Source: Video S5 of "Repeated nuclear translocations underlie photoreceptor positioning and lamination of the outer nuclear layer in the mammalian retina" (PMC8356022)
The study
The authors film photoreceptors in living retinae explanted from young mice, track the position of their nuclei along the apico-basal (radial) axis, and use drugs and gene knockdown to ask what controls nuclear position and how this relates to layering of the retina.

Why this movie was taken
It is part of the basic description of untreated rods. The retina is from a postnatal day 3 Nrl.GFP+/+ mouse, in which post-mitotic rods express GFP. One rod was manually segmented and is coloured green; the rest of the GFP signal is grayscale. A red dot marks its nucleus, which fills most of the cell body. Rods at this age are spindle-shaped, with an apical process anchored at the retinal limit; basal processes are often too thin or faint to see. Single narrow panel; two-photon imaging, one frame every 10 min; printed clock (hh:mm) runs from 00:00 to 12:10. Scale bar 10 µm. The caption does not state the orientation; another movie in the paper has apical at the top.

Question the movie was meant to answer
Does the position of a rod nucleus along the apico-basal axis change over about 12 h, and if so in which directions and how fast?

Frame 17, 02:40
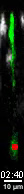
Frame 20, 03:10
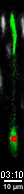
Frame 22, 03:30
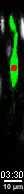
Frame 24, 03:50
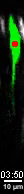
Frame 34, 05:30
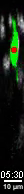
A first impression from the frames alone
A neighbouring rod sinks as the ascending soma arrives, as if the two trade places. Seen: at 03:20-03:30 a GFP-positive body lies beside the thin apical process, about 15-20 µm below the apical end. As the traced soma reaches that level, the body appears lower: beside the soma's basal half at 03:40-04:10, then beside its basal tip by 04:50-05:10. That is roughly 10-12 µm basal in 80-100 min by eye, while the more apical rods stay nearly level. The notes record the ascent and parking but not this counter-movement. Inference: an actively rising nucleus may displace a packed neighbour downward, so one cell's ascent could cause another's slow descent. This would directly link fast active ascent to slow passive descent. Caveats: it is one pair, the neighbour is partly hidden around 03:50, and a different rod could have drifted into view.

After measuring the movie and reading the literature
Neighbour rod seems to sink after another arrives
In one pair of cells a neighbouring rod appears lower after the filmed rod's nucleus shoots up beside it, but the view changes midway, the neighbour had itself just risen, and the paper already proposes that nuclei push each other down, so cause cannot be told.

First, what could not be done: no 3D stack is available, so the neighbour's identity cannot be proved, and too few ascents exist for an arrival-aligned, time-shuffled test. The claim rests on one pair.

Rod nuclei in the young mouse retina shoot apically and drift slowly back. The first reader saw a neighbour sink as the traced nucleus arrived. The apparent sinking is in the pixels: the left gray body goes from 50.6 px at 03:30 to 70.4 px at 04:50, 11 µm raw and 9 µm relative to the neighbours' apical edge. The traced nucleus arrived by 03:50 and then stayed.

Three things weaken it. The body had just risen, from about 40 px to 33-35 px below the edge, before the ascent; against its earlier level it ends only about 4 µm lower. The view changes most at 04:30-04:50 (correlation 0.71 twice, the lowest of 73 pairs); the body nearly vanishes and returns shifted sideways with more of it visible. And about two thirds of the sinking follows parking; from 05:10 the body drifts back up while a right neighbour rises to the same depth.

Other evidence is mixed. In mmc3, the one other movie with an ascent, neighbours also sink about 10 µm afterwards, which fits pushing; but they had first risen, which fits collective motion. The main movie's second ascent cannot decide: two neighbours move -2.6 and +1.8 px over f70-74, or +4.5 px each over f71-74, and the film ends. Without a traced ascent, 6 of 19 tracks (mmc4, mmc5) sink 13 px or more, but only 2 of 19 sink 18 px or more, and 0 of 8 others in the main movie do. So a sinking of this size is uncommon, which goes against calling it mere jitter. The tracker is rough.

The mechanism is already proposed in the source paper's abstract and Discussion. Its ciliobrevin data cut both ways: without fast ascents, basal movements are slower and shorter but as frequent. In zebrafish progenitors a neighbour-speed test found no correlation.

Seen: a flanking body lower after one arrival, identity uncertain. Untested: cause. I judge an unrelated excursion or a change of cell more likely (about 70%, inferred) than pushing by the arriving nucleus (about 25%). Nothing mechanistically new is established.

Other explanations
1. The arriving nucleus pushes the neighbour basally: about 25%. For: first step at f22-23, sinking continues to f30; size is rare among tracks without a traced ascent (2 of 19); in mmc3 the inner neighbour goes about 77 to 96 px by eye over f28-38, after arrival, and local cross-correlation agrees in direction; in the paper ciliobrevin D nearly abolishes rapid apical events and slows and shortens basal movement (quadratic coefficient 0.009 to 0.003, p = 0.006). Against: about two thirds of the raw sinking follows parking (though slow relaxation would allow that); the prior rise; the later return; in mmc3 neighbours rise first and the left body turns while the soma is still on its way. Basal event frequency is unchanged under the drug (2.6 vs 3.1 per 1000 min, n.s.) although rapid apical events fall from 0.3 to 0.0. The drug is not rod-specific, so this is not decisive.
The second ascent is weak evidence either way: over f70-74 two left neighbours move -2.6 and +1.8 px relative to the traced tip, but over f71-74 both move +4.5 px basally (2.5 µm), one is cut by the panel edge, and the film ends.
2. Different rods before and after f29: about 30% (counted above). For: near-vanishing, lateral shift, lowest correlations. Against: depth is roughly continuous (64.8, 66.1, 70.4 px).
3. Stage or tissue drift alone: under 5%; apical edge moves 0-4 px in f22-32.
4. Segmentation paint: minor alone; the mask hides part of the body in f23-28, and a mask bulge at f14-15 beside a two-part gray body at f16 suggests that paint can cover a neighbour.

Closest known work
Nearest: PMC8356022 (source, opened): same tissue and proposed mechanism; no pairwise test. PMC7538155, Azizi 2020, zebrafish retina (opened): tested whether a nucleus's speed correlates with its nearest neighbours', by position, direction and a 2-min lag; no correlation, favours apical crowding. Progenitors, not rods, and short lags, so an 80-min displacement is not excluded by it. PMC2791877, Norden 2009 (opened): proposes that nuclei are pushed away to make room and nudged by neighbours; no pairwise test seen. PMC11659106, Shimamura and Miyata 2024 (opened): mouse cortex, nuclei passed by apically moving nuclei can be pushed laterally; cites Leung 2011, Kosodo 2011 and Shinoda 2018 for passive basal movement. PMC3465324, Razafsky 2012 (opened): suggests passive migration for cones. PMC3101991 (Kosodo 2011) and PMC3201665 (Leung 2011) tried, not in the open collection. PMC4309187 seen in search, not opened. Left as new: only one uncertain rod pair, not a new mechanism.

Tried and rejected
Automatic tracking of flanking somata: short tracks, possible swaps, maximum over windows (biased high), and thresholds in pixels; scale bars of mmc4 and mmc5 were not measured. As a check it recovers a long descent at the traced cell's position in mmc4 (72 to about 130 px). Tracks near the red dot were removed by a rule, which may leave fragments of the traced cell. Main-movie tracks excluded the target itself. Population alignment in mmc2's slab view rejected: moving-camera rendering at about 14 min per frame with few marked cells. mmc10 (ciliobrevin) was only viewed: little motion in 7 frames, nothing to align to. Cross-correlation in mmc3 can also follow the traced cell, so it was used for direction only.

